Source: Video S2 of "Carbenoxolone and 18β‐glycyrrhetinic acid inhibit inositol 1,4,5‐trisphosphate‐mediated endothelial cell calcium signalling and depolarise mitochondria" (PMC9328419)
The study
The authors image calcium in the endothelium of intact rat mesenteric arteries, cut open and pinned flat, and use two drugs widely applied as gap junction blockers (carbenoxolone and 18β-glycyrrhetinic acid) to study calcium signalling between cells.

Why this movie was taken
It is a control without blockers. Cells carry the calcium dye Cal-520 (grey) and caged IP3, an inactive form of a messenger that acts on calcium stores. After a 30 s baseline, a flash of about 1 ms releases IP3 in a spot about 70 µm wide; according to the caption a yellow circle marks it (not visible in the first or last frame). Green shows calcium activity computed from the same dye. Upper panel: repeat 1; lower panel: repeat 2, same preparation 30 min later. Widefield recording at 10 Hz; printed clock 0.0 to 99.6 s. Scale bar 50 µm.

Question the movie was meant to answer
After IP3 is released locally, where and when does calcium change, and how do the two recordings compare?

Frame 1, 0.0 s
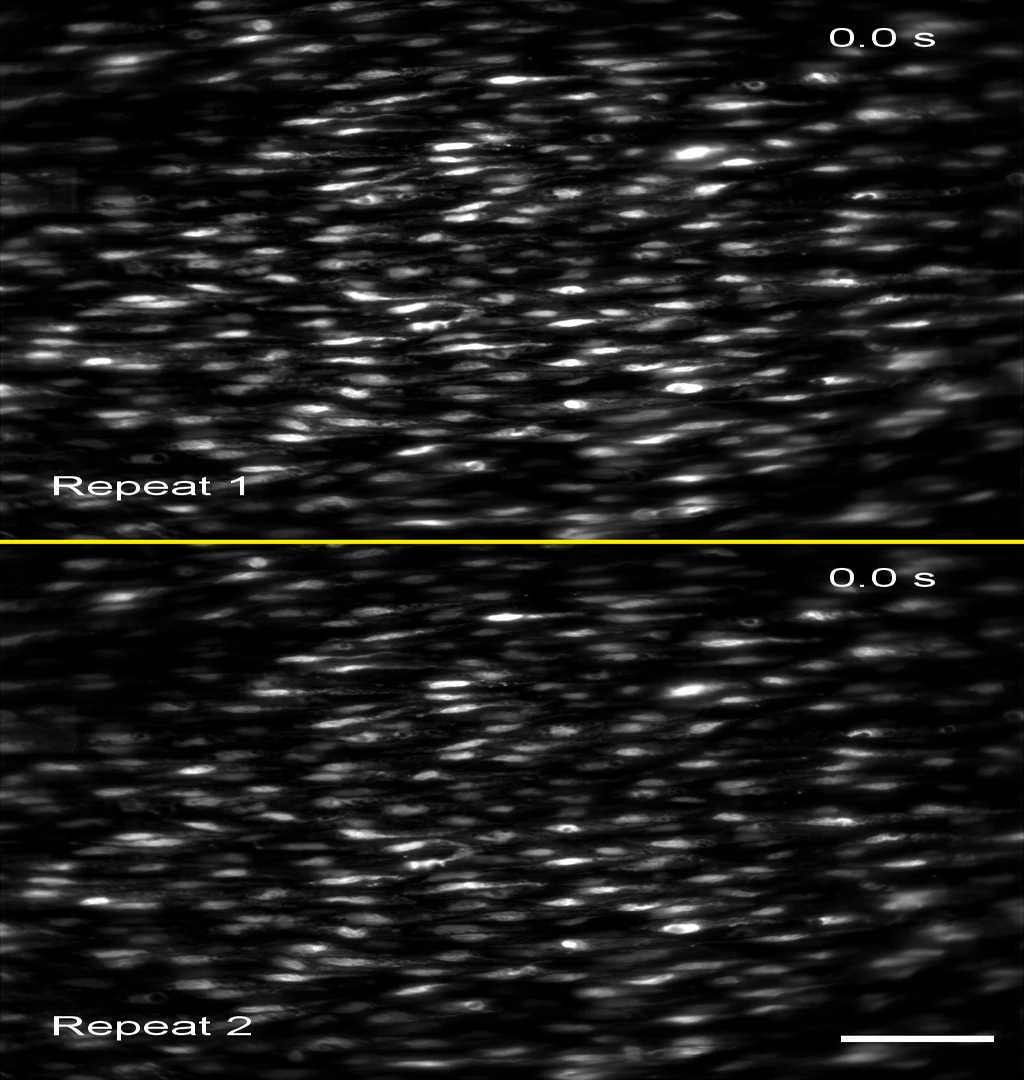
The tissue is the endothelium of a rat mesenteric artery, a single layer of cells lining the lumen. The cells lie nearly parallel, probably along the vessel's long axis, as is typical under flow. Cal-520 is brightest in oval bodies, one per cell, most likely the nucleus and the thick cytoplasm around it; the thin margins are barely resolved.

In endothelium generally, agonists activate phospholipase C, which makes IP3. IP3 opens receptors on the endoplasmic reticulum, and the released calcium drives nitric oxide production and endothelium-dependent hyperpolarization, relaxing the underlying muscle. Gap junctions can let IP3, calcium and current pass between neighbours. Uncaging skips the surface receptors and phospholipase C, so the flash tests the store release step directly, then whether untargeted neighbours respond. Repeat 2 tests whether stores, dye and remaining caged IP3 support a second response.

The cells are now at baseline, 30 s before release, with no calcium activity marked in either recording. Uneven brightness between cells may reflect dye loading and thickness as much as resting calcium. Many of the same cells are recognizable in both recordings, so they can be compared almost cell by cell. Several look dimmer in repeat 2, perhaps from bleaching or dye loss, which alone would not mean lower calcium.

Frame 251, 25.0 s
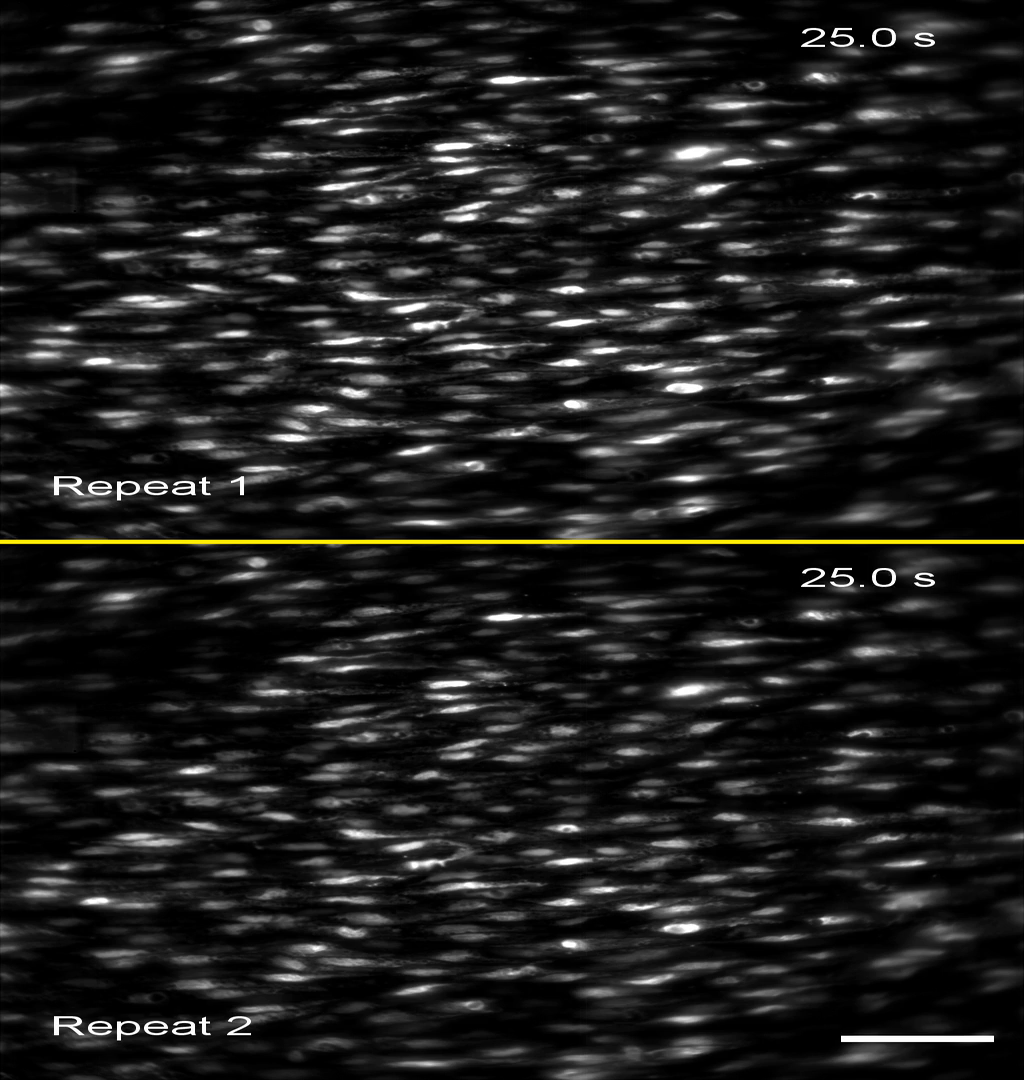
The endothelium stays near rest before release, except for one cell in repeat 1 that shows weak calcium activity of its own. This brightly loaded cell, just below the brightest cell of the right half, is faintly marked at about 4 s, unmarked at 8 s, clearest at 12 to 17 s, and fading by 21 s. By 25 s it is back near its starting level.

Isolated endothelial cells in intact arteries are known to fire spontaneously, usually through store release by IP3 receptors under low basal IP3. That probably explains this cell, although the signal is small and its source is not tested here. Its neighbours show no marked activity, so a weak rise in one cell does not visibly recruit them.

In repeat 2 the same cell looks dimmer and shows no marked activity, nor does any other cell. Both sheets therefore approach the flash with an essentially quiet baseline, against which a coordinated response should stand out.

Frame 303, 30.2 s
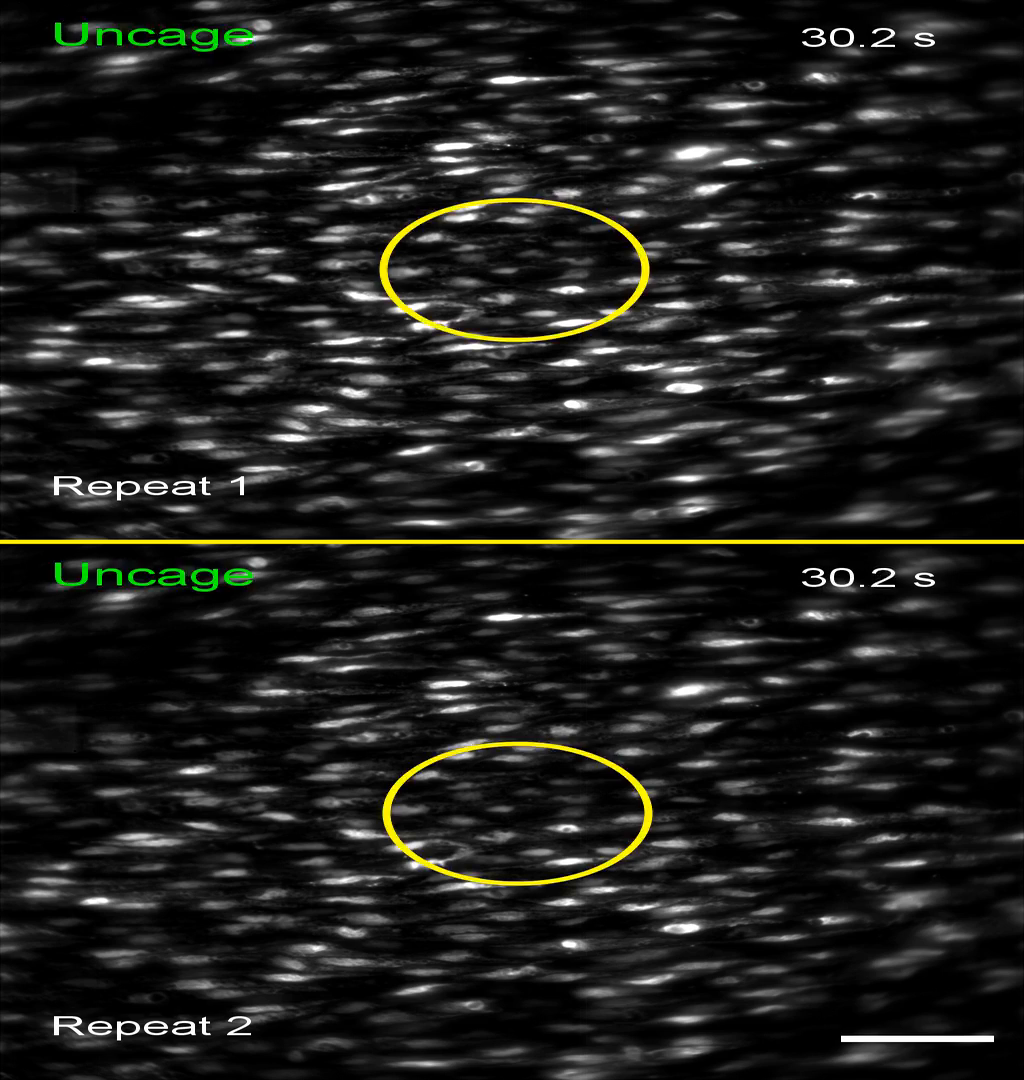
The targeted endothelial cells are at the moment of IP3 release but show no calcium response yet. The uncaging label and target outline are now on, and no activity is marked in either recording. The Cal-520 picture beneath the activity map is a fixed image, so only the map can report a calcium change. Photolysis itself takes milliseconds or less. In other cells, strong IP3 uncaging usually raises calcium within tens to hundreds of milliseconds, as receptors bind IP3 and released calcium helps open more of them. So either the flash has only just fired or the label slightly precedes it; these frames cannot tell which.

The outline encloses roughly twenty cell bodies, mostly modestly loaded, and the same recognizable cells in both repeats, so essentially one patch is tested twice. The spontaneously active cell lies outside it and has stayed unmarked since 25 s. Both sheets therefore enter release quiet, and any early rise confined to the target can be attributed to the photoreleased IP3.

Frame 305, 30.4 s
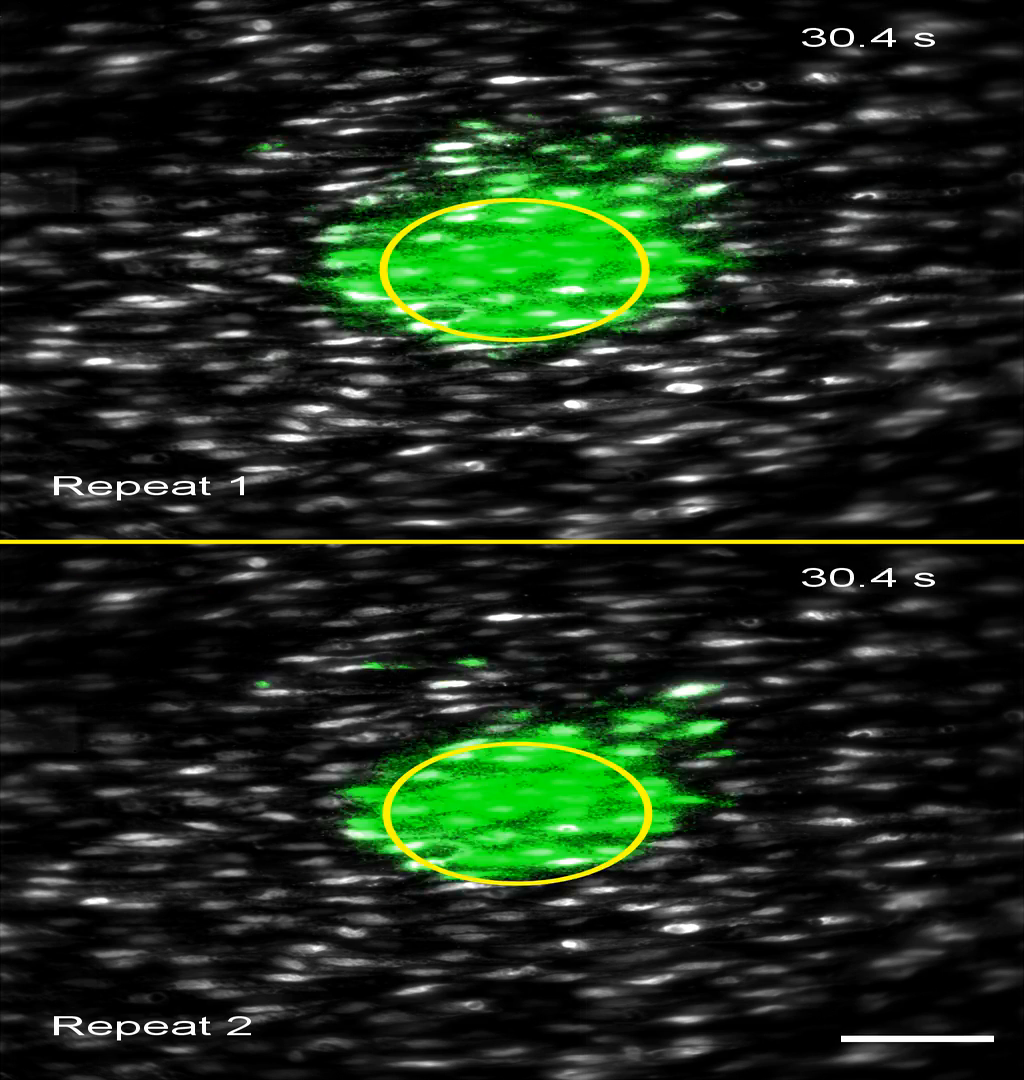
The photoreleased IP3 has opened endoplasmic reticulum stores almost together across the targeted patch: within 0.2 s, calcium activity goes from none to nearly every targeted cell in both repeats. This suggests each cell releases its own calcium rather than waiting for a wave to arrive.

The response is not confined to the target. In repeat 1 it continues about 20 µm past both ends, as expected where long cells straddle the edge, and about 30 µm beyond one flank but hardly past the other. Even at the fast in vitro diffusion coefficient, which intact cells probably do not reach (PMC9941478), IP3 would move only about 15 µm in 0.2 s, so simple diffusion from the target is unlikely. Stray or off-centre uncaging light could reach these cells; so could a regenerative signal in which each responding cell makes its neighbour produce fresh IP3, proposed from later work in this tissue (PMC12243451).

Repeat 2 recruits fewer cells, perhaps from less caged IP3, dye or stored calcium, but keeps the same lopsided pattern, even a distant isolated spot. The previously spontaneous cell now appears active in both.

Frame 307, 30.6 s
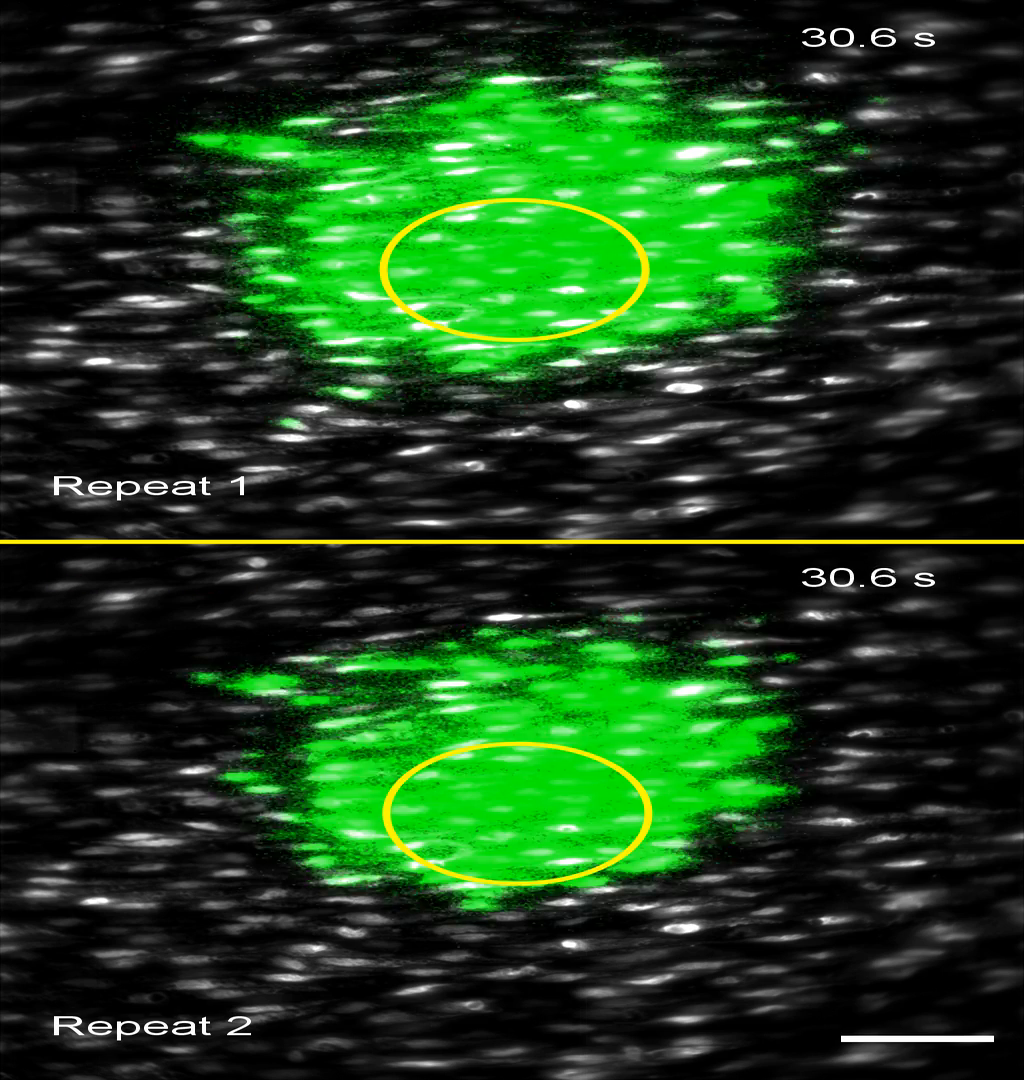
The calcium response is now recruiting cells well outside the target: in 0.2 s the active area grows about 2.5-fold in both repeats and covers several times the targeted area. It grows past both ends and on the previously spared flank, though the lopsidedness persists. The outer edge typically advances 25 to 30 µm, or 130 to 160 µm/s, and farther on the favoured flank, faster than most intercellular calcium waves reported elsewhere.

That pace does not settle the mechanism. Cells given less IP3 by stray light would open their stores later, and this could look like a travelling wave. A relay is also possible: later work in this tissue found that blocking IP3 synthesis held the response to just beyond the flash site, whereas a gap junction peptide blocker left the spread unchanged, pointing to each cell regenerating IP3 rather than IP3 diffusing through junctions (PMC12243451). This movie tests neither. A few cells respond ahead of the continuous edge, skipping neighbours, which suggests differing IP3 sensitivity or dose rather than strict relay. The faint speckle around the edge may be widefield glow, so cell-shaped signals are safer evidence.

The isolated early spot has become an elongated active cell in both repeats, consistent with release spreading within it. Repeat 2 stays smaller but has largely caught up, so part of its early shortfall was delay.

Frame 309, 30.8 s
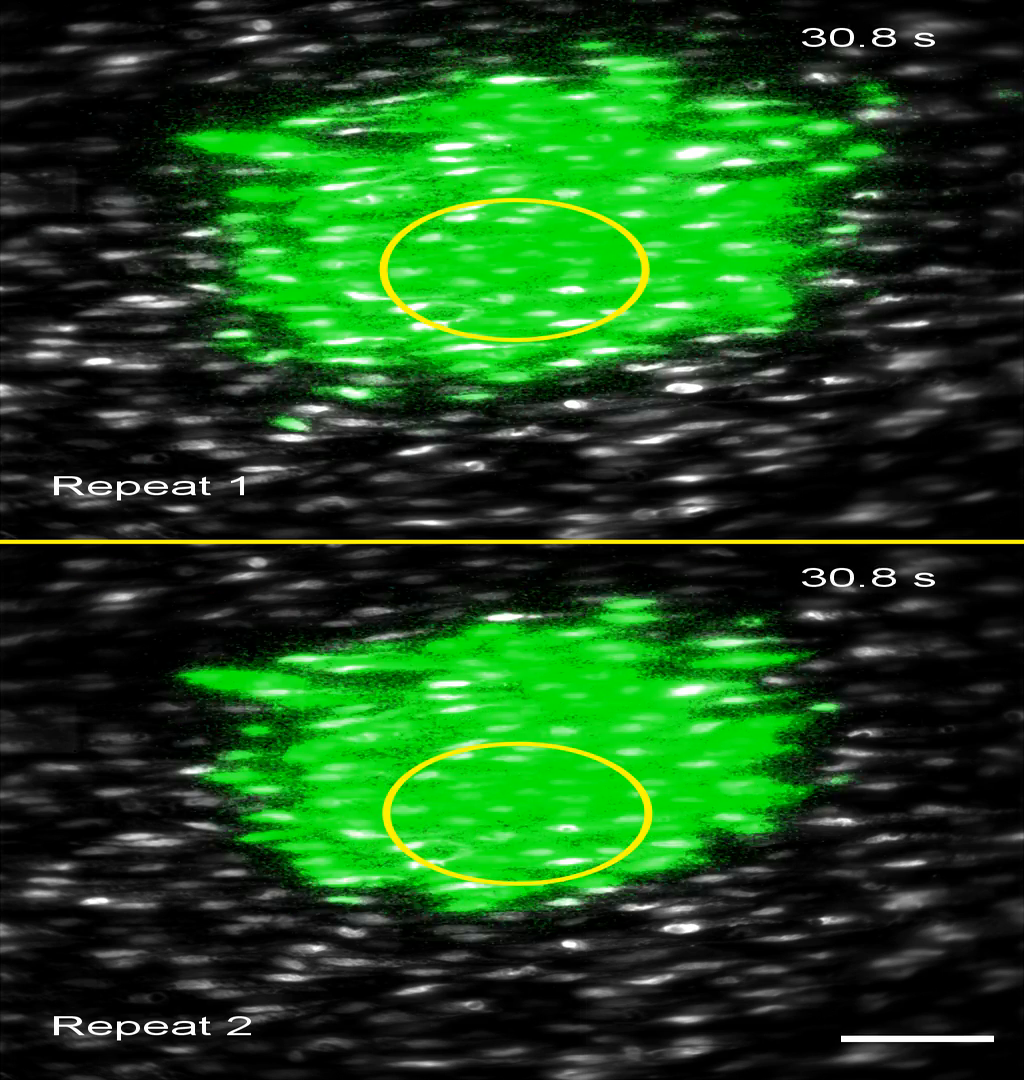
The spread of store release is slowing, and more of the new activity now comes from cells filling in behind the edge. The continuous edge typically moves only about 5 to 15 µm in this 0.2 s, less than half its previous advance. It gains about as much on the flank reached first as at the two ends, and least on the flank that was spared at first. In repeat 2, previously silent cells between early responders join in, and the early elongated cell at one end is active over a broader area, probably as calcium release spreads within it.

Slowing fits IP3 becoming diluted as it moves between cells or a relay losing strength, but equally a stray-light dose that falls with distance and triggers later release, so it does not separate them. The late filling-in supports differing sensitivity or dose between cells. Repeat 2 now resembles repeat 1 about 0.2 s earlier, matching it closely in active area, which strengthens the case for delay, although repeat 1 still reaches farther, with scattered active cells ahead of its edge. The target stays fully marked, but its calcium level cannot be read from this display.

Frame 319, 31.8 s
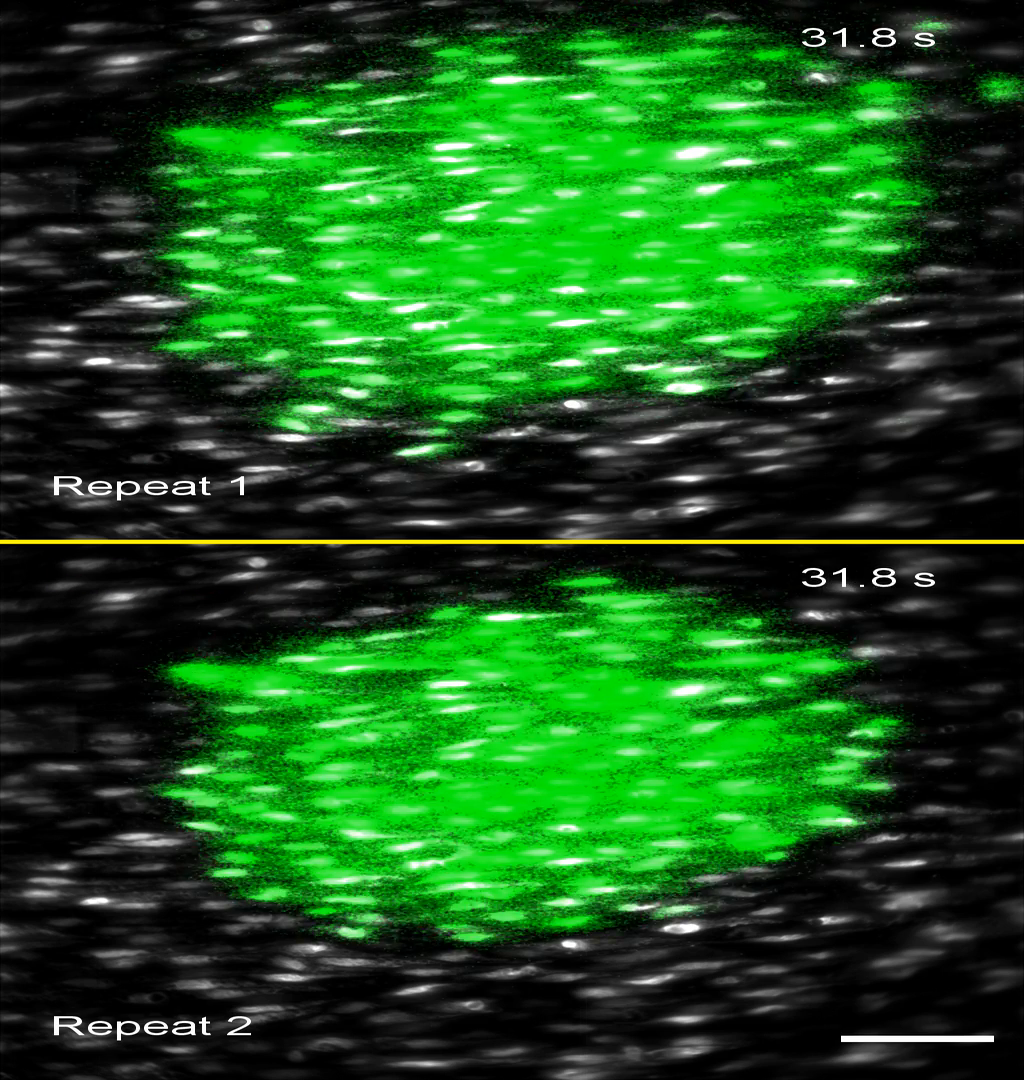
The response is changing from rapid recruitment to slow cell-by-cell extension, while calcium signals inside the active patch start to fall. At the two ends, the edge gains only about 15 to 25 µm in this whole second, most of it in the first half, and little between 31.6 and 31.8 s. This slower pace overlaps intercellular waves reported elsewhere, so a signal passing between neighbours is plausible here, as is late release in weakly exposed cells. In repeat 1, a distant cell beyond one end becomes strongly active while separated from the patch by unmarked cells, which argues against simple relay for that cell.

From about 31.2 s, the nearly continuous activity breaks up, mostly toward the two ends, leaving marked cell bodies separated by patchier margins. Calcium pumps are probably beginning to outpace release, though thin margins also give weak signal. Repeat 2 still recruits fewer cells as its edge slows, so delay alone does not explain the difference.

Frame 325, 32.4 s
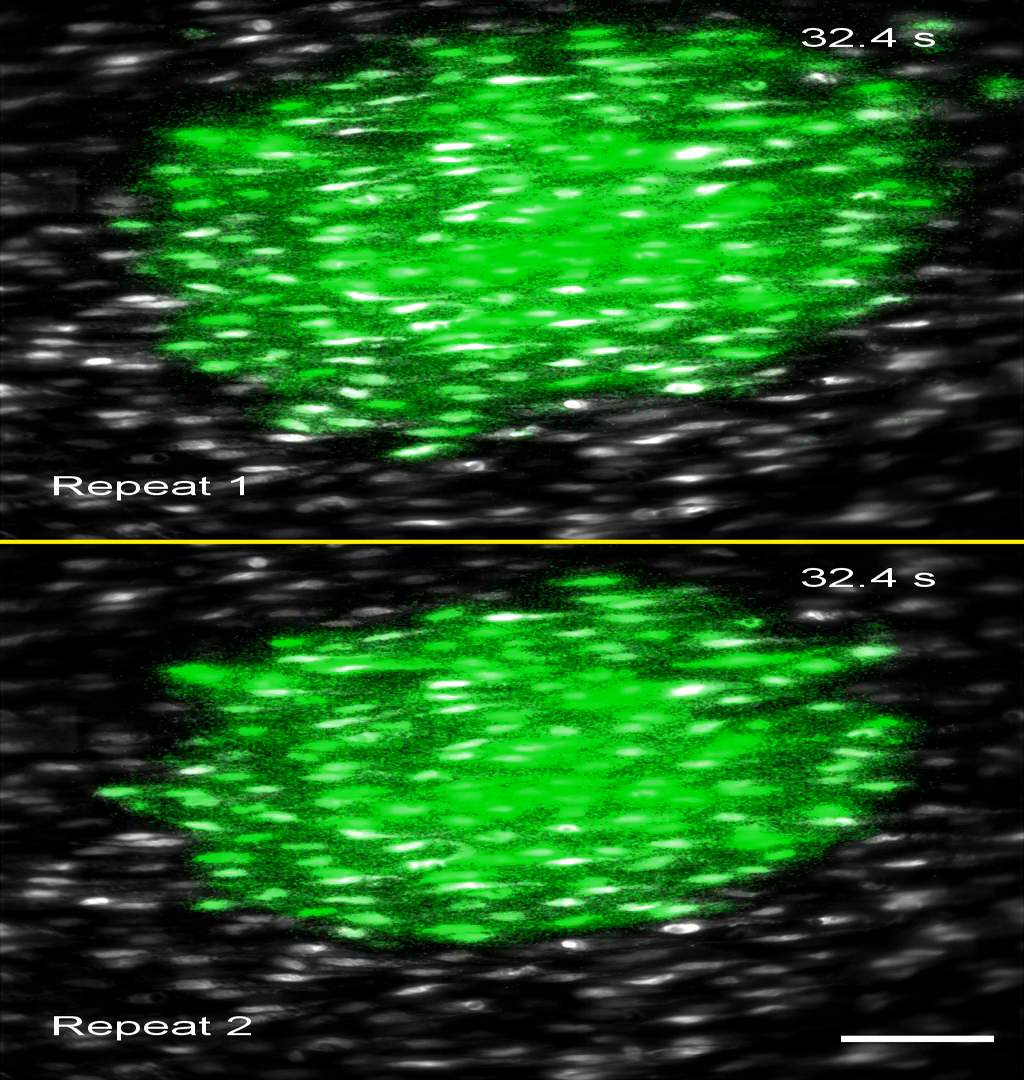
The active patch is now doing two things at once: a few cells at the rim are still being recruited, while calcium activity behind them subsides. In both repeats the nearly continuous activity breaks up further into separate cell bodies and lasts longest in and around the target. That is expected if IP3 was highest there and keeps stores releasing while pumps win elsewhere. In repeat 1 the isolated distant cell is already weaker, so its response was a brief transient.

Recruitment is sparse. In repeat 2 activity extends about 20 µm beyond one end over 0.6 s, in a narrow projection continuous with active cells. This suits IP3 spreading between or within cells, though delayed release after a small light dose remains possible. Repeat 1 instead gains a cell in a different row at that end, so late recruitment probably depends on cells near threshold. At the other end, repeat 2 adds a bright cell already active in repeat 1, so part of its shortfall is still delay.

